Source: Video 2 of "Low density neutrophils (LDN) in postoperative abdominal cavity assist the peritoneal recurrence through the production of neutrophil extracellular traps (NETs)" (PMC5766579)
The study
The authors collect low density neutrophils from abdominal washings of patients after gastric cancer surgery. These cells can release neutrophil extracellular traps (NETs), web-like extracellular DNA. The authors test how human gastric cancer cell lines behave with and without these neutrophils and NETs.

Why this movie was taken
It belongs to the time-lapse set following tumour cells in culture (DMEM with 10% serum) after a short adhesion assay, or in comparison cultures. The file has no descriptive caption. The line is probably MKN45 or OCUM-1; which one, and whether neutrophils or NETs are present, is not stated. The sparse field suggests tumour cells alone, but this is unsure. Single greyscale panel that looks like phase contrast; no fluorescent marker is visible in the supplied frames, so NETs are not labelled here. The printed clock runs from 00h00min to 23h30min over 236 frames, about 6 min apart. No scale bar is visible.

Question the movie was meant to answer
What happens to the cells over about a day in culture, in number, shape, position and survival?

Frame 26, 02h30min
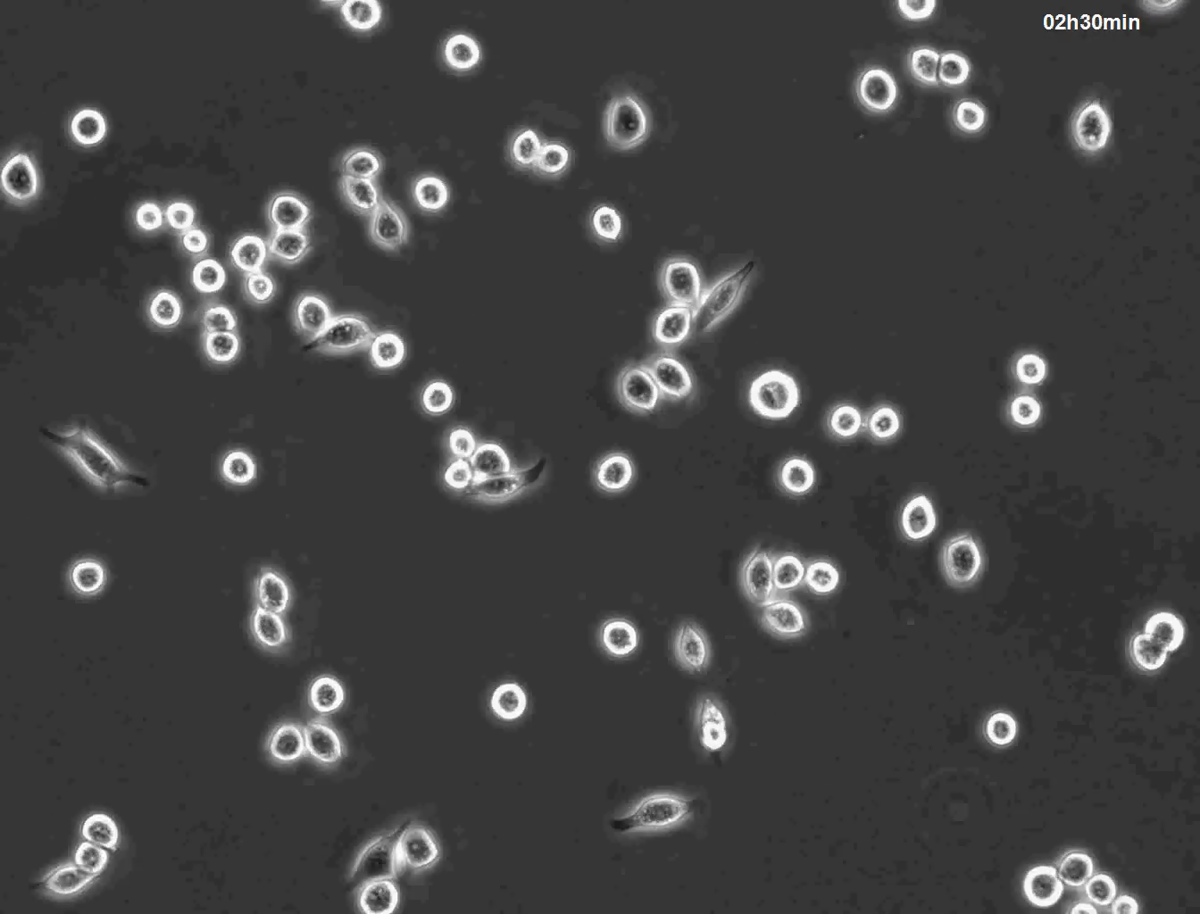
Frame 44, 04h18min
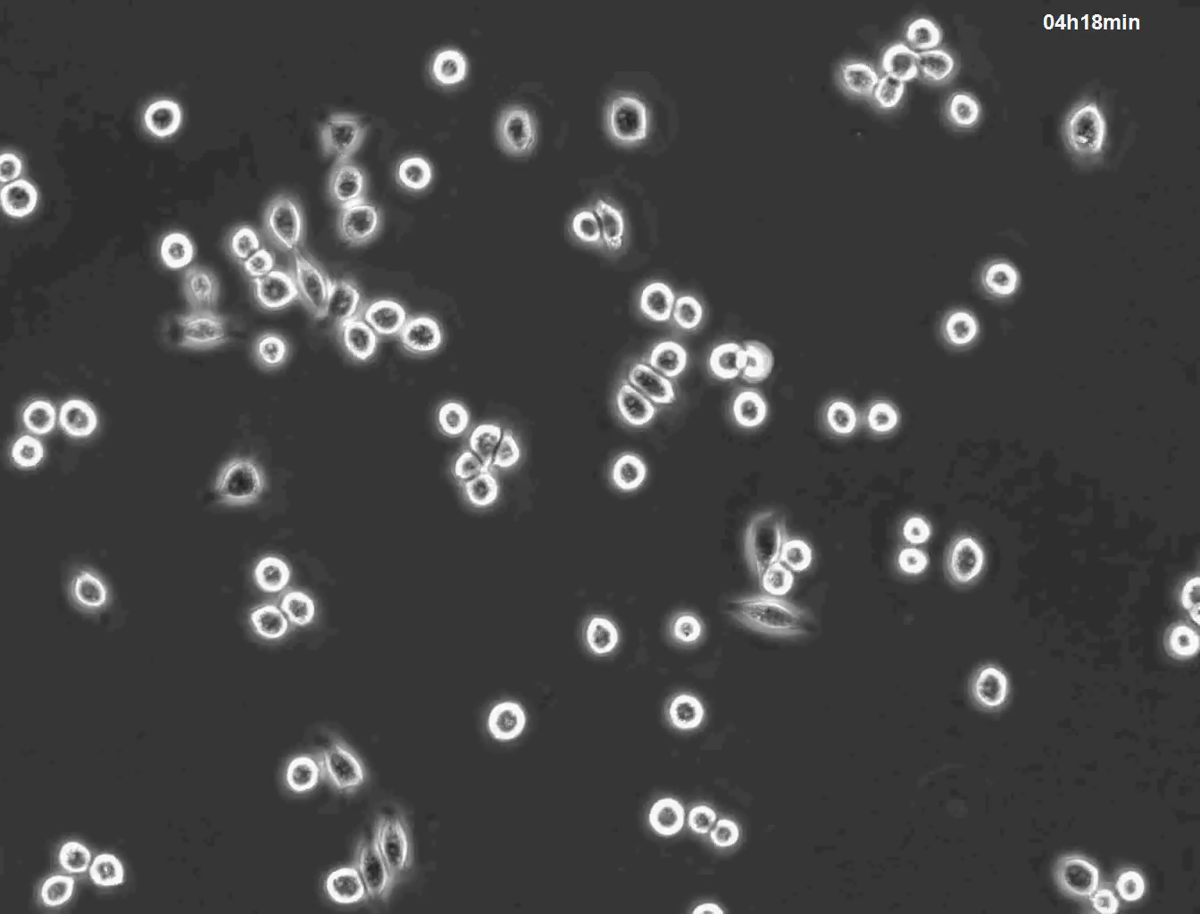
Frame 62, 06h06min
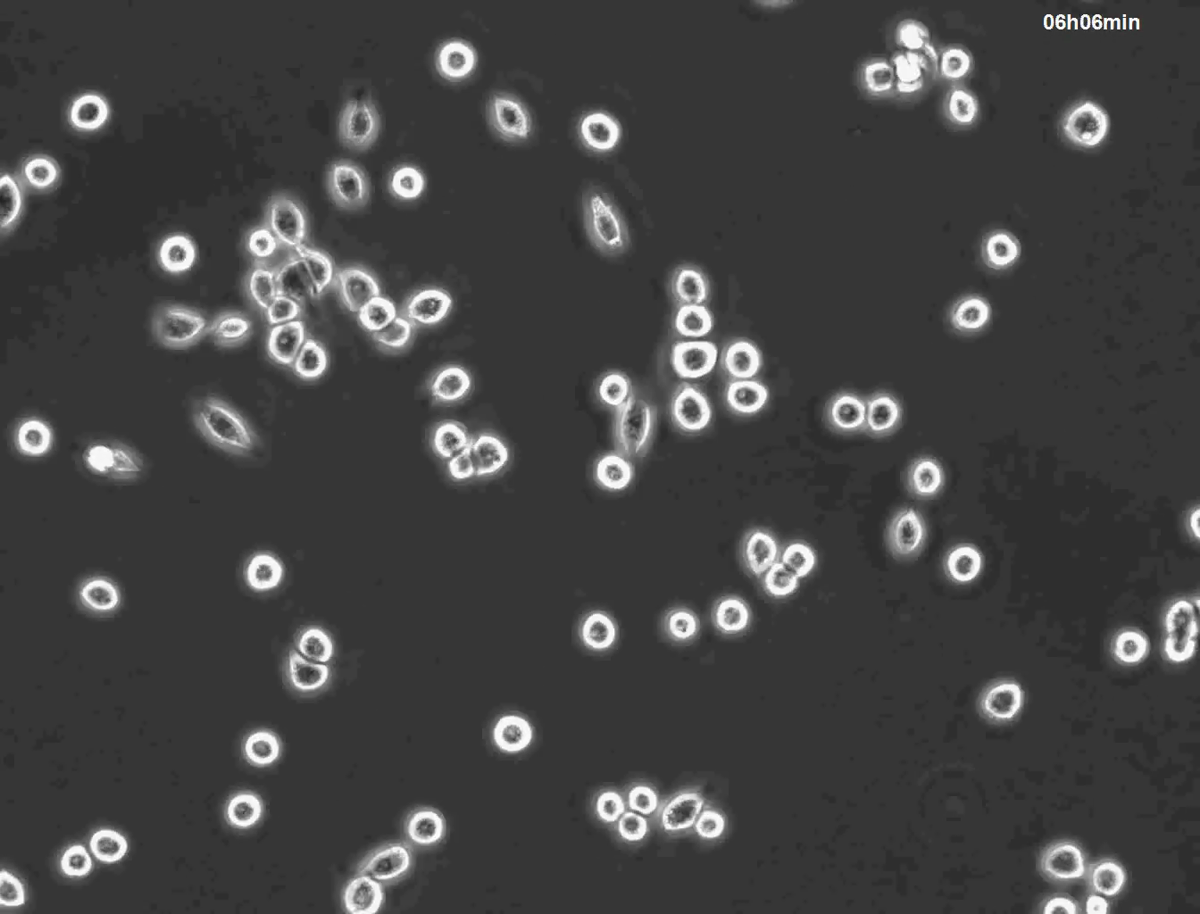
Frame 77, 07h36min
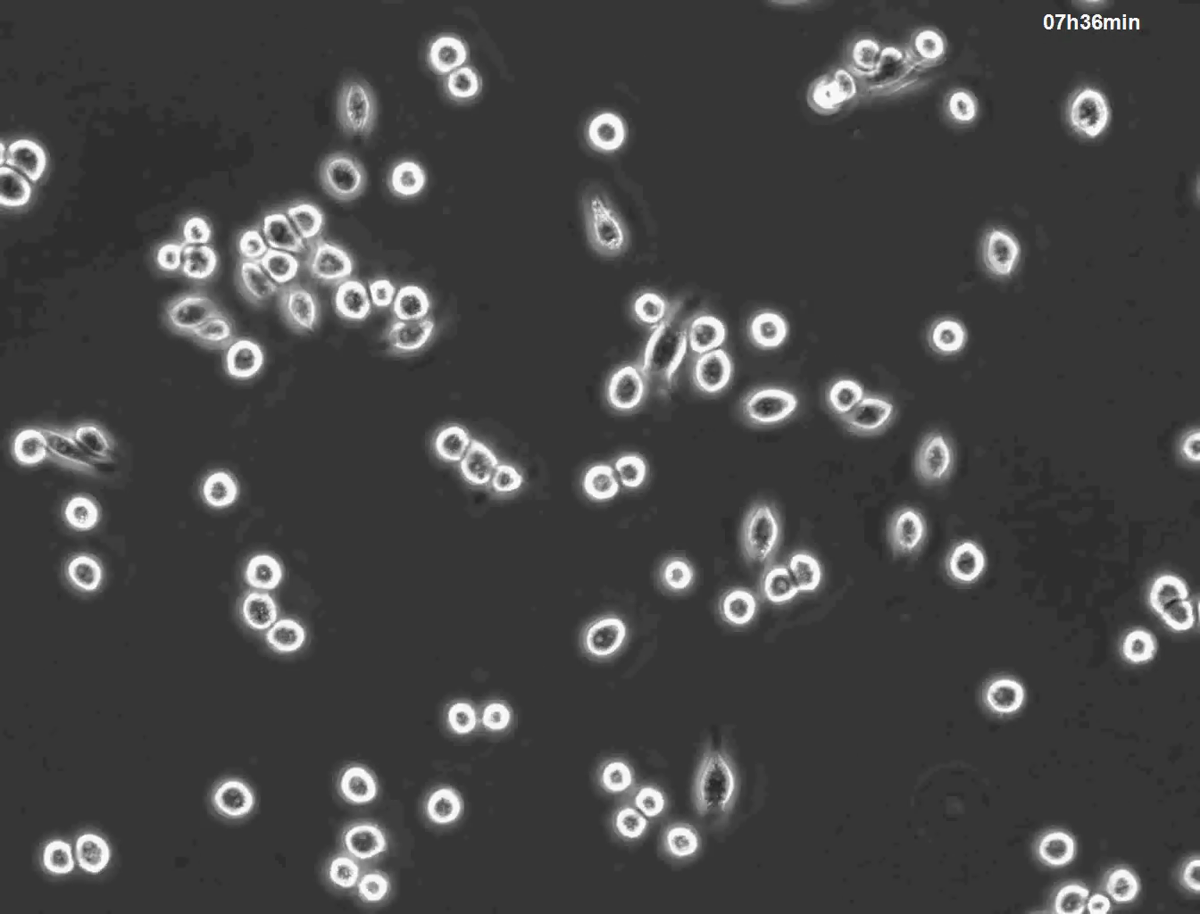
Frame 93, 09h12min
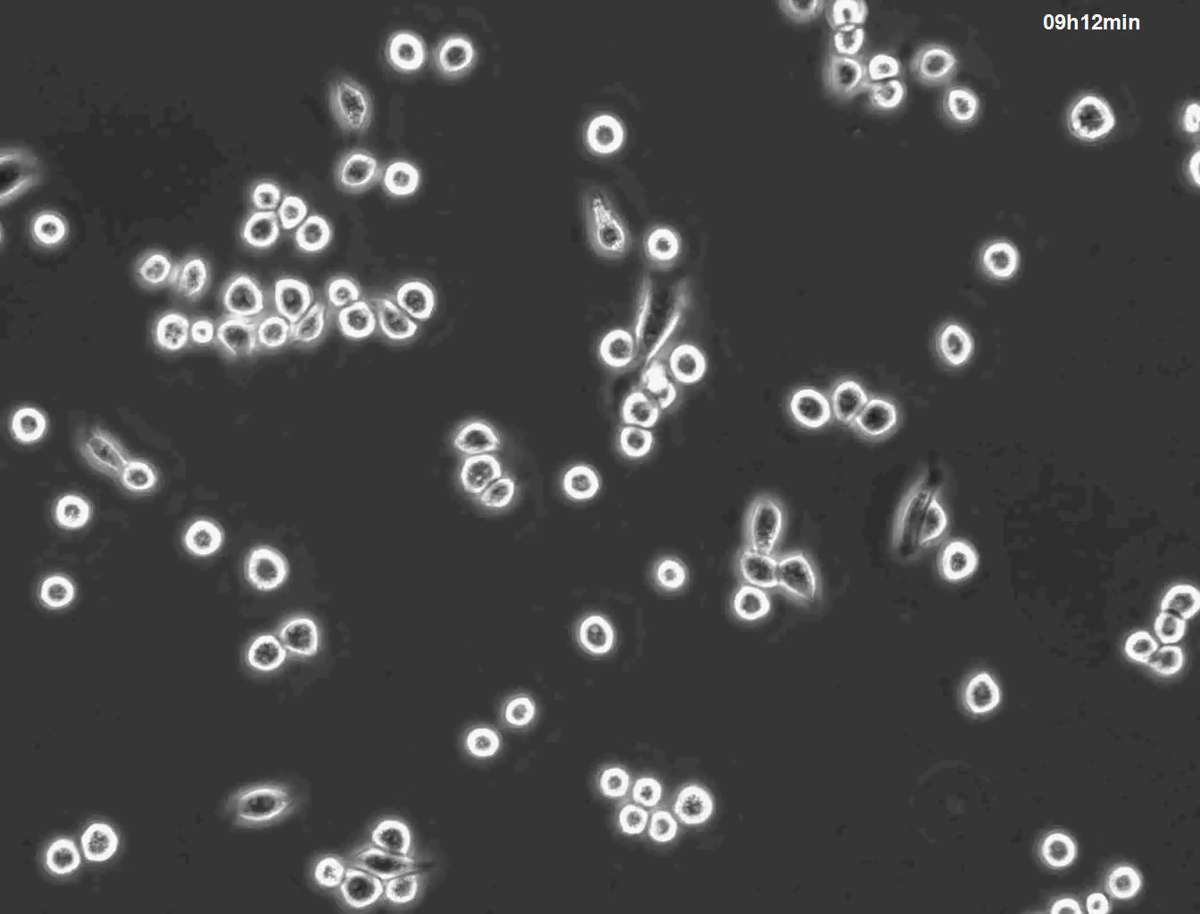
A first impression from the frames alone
A completed-looking division reverses into one large cell that does not visibly divide again. Seen across notes and sheets: the sphere splits at about 03h42, its daughters overlap from 04h18, one outline lies within the other at 05h06, and by 05h54 one larger cell remains with no partner seen leaving. It then elongates and spreads more broadly than most cells and shows no division through 23h30, although the population roughly doubles. Established: failed abscission can give binucleate cells, and weak matrix attachment can promote both failed cytokinesis and entosis. Inference: late cytokinesis failure is the simplest cause; sister engulfment or fusion would look similar. Nuclear number is not visible.

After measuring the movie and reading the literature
Two daughter cells become one cell again
In 1 of about 15 divisions that could be followed in one film, a large cancer cell split in two, but within about two hours only one large cell was visible, and it crawled for some 17 hours without dividing before the film ended.

No nuclear, membrane or midbody label exists in this film, so what joined the two daughters cannot be tested. What can be seen is one event, in 1 of about 15 divisions I could follow by eye.

A large round cell in the middle of the field shows a bar like a metaphase plate and splits between frames 37 and 38. A narrow bright structure lies between the daughters. At frames 43 to 44 one daughter rises out of focus; at 49 to 55 the pair is stacked; by 56 to 60 one cell is visible. The stacking hides the moment of change.

Could the second daughter have been missed? The local group held ten cells just before and nine in each later frame counted, with no departure found. Size helps less. Daughters measured about 1100 pixels, the mother 1869 to 1966. The product was 1305 to 1607 at frames 57 to 62, between the estimates for one and two daughters, and about 1550 to 2200 afterwards, when spreading adds to it. A lost daughter is therefore unlikely but not excluded.

Overlap itself proves little. Three other sister pairs overlapped in the same way and came apart. What sets this pair apart is that it never resolved. The division detector was poor and missed this very event, so I claim no rate.

Two points were missing from the first reading. The mother was already the largest of 22 isolated round cells at frame 1, so it may have been abnormal before this mitosis. And the product retracts and brightens in the last four frames, perhaps rounding for mitosis. The lack of a second division is limited by the end of the film, about 17 hours later, and is no evidence of arrest.

Late cytokinesis failure is the simplest inference. Sister engulfment is the main rival; the absence of a vacuole-like ring afterwards weighs against it without excluding it. Weak adhesion as a cause is untested. The other two movies were sampled too thinly to say whether the event repeats.

The paper says only that tumour cells proliferated; Figs 2 to 4 and the supplement show no division outcomes. The nearest paper opened reports spontaneous cytokinesis failure in about 0.3 to 0.4% of untreated cancer cells. Related outcomes are known in detached fibroblasts, engineered stem cells and mitotic entosis. What is left as new is one unlabelled example in a gastric cancer culture, of low interest without labelled repeats.

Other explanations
1. Sister entosis or engulfment, about 15%. For: disc within an outline at 51-54; daughters engulfing each other are recorded in PMC5505699. Against: similar discs resolve into two cells elsewhere; no vacuole-like ring after frame 60. A rapidly digested or low-contrast inner cell is not excluded.
2. Fusion of sisters after completed abscission, about 8%. Phase images cannot tell it from bridge regression.
3. A daughter floated off or left between frames, about 7%. For: it had already lifted out of focus at 44; product size at 57-62 is between one and two daughters. Against: unbroken local count, every size above both daughters (1305 against at most 1273), and an unusually large product later.
4. Two cells stacked and travelling as one, about 3%. For: other sisters overlap on and off for over an hour. Against: the product flattens and crawls in focus with no second outline.
5. Weak adhesion as cause: cannot tell. Weak attachment hinders abscission in non-transformed cells (PMC6702736), but the other stacked sisters here separated.
6. Neutrophils or NETs as cause: no support; the abundant small bright cells of movie 3 are not seen around this cell (checks against 10).

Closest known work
NEAREST, passages opened: PMC6721694. Live imaging of MGC-803 and MCF-7: untreated controls show spontaneous cytokinesis failure in about 0.3% and 0.4%, raised by heat, with products followed to later divisions. Same: spontaneous failure in cancer cells and a polyploid product. Left as new: only one unlabelled example in this culture (MKN45 by the supplement legend), with visible sister stacking before the merge.
PMC6702736 (passages opened): detached fibroblasts, furrow regression to binucleate cells; adherent binucleate SV40LT cells can divide again. Different: non-cancer cells, forced suspension.
PMC5505699 (passages opened): mitotic entosis, with daughters engulfing each other in Cdc42-depleted 16HBE, and constitutive in cancer lines including MCF7 and HCT116. This is the rival route.
PMC13047055 (passages opened): daughter re-coalescence in mouse stem cells with fused chromosomes, with chromatin bridges and binucleate intermediates. Different: engineered cause.
Not opened, search abstracts only: PMC9957731 (giant cancer cells), PMC5058720 (adhesion and abscission), PMC5355243 (binucleates after asbestos). No MKN45-specific report in two searches.

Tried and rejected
1. Solid bright blobs as a merge signature: 306 tracks, 35 long; not specific, as stacked sisters that later separate give the same signal.
2. Automatic division census (a check returned nothing; a check gave 49 candidates): many false pairs and it missed the target, so no rate is claimed.
3. First lookup of the mother's size matched a small neighbour; corrected in a check.
4. First watershed picture lost the stacked cell at frame 52; areas come from a check.
5. Product size as proof that both daughters are present: rejected, since frames 57-62 fall short of the sum.
6. Weak adhesion and neutrophils as causes: no comparison available.

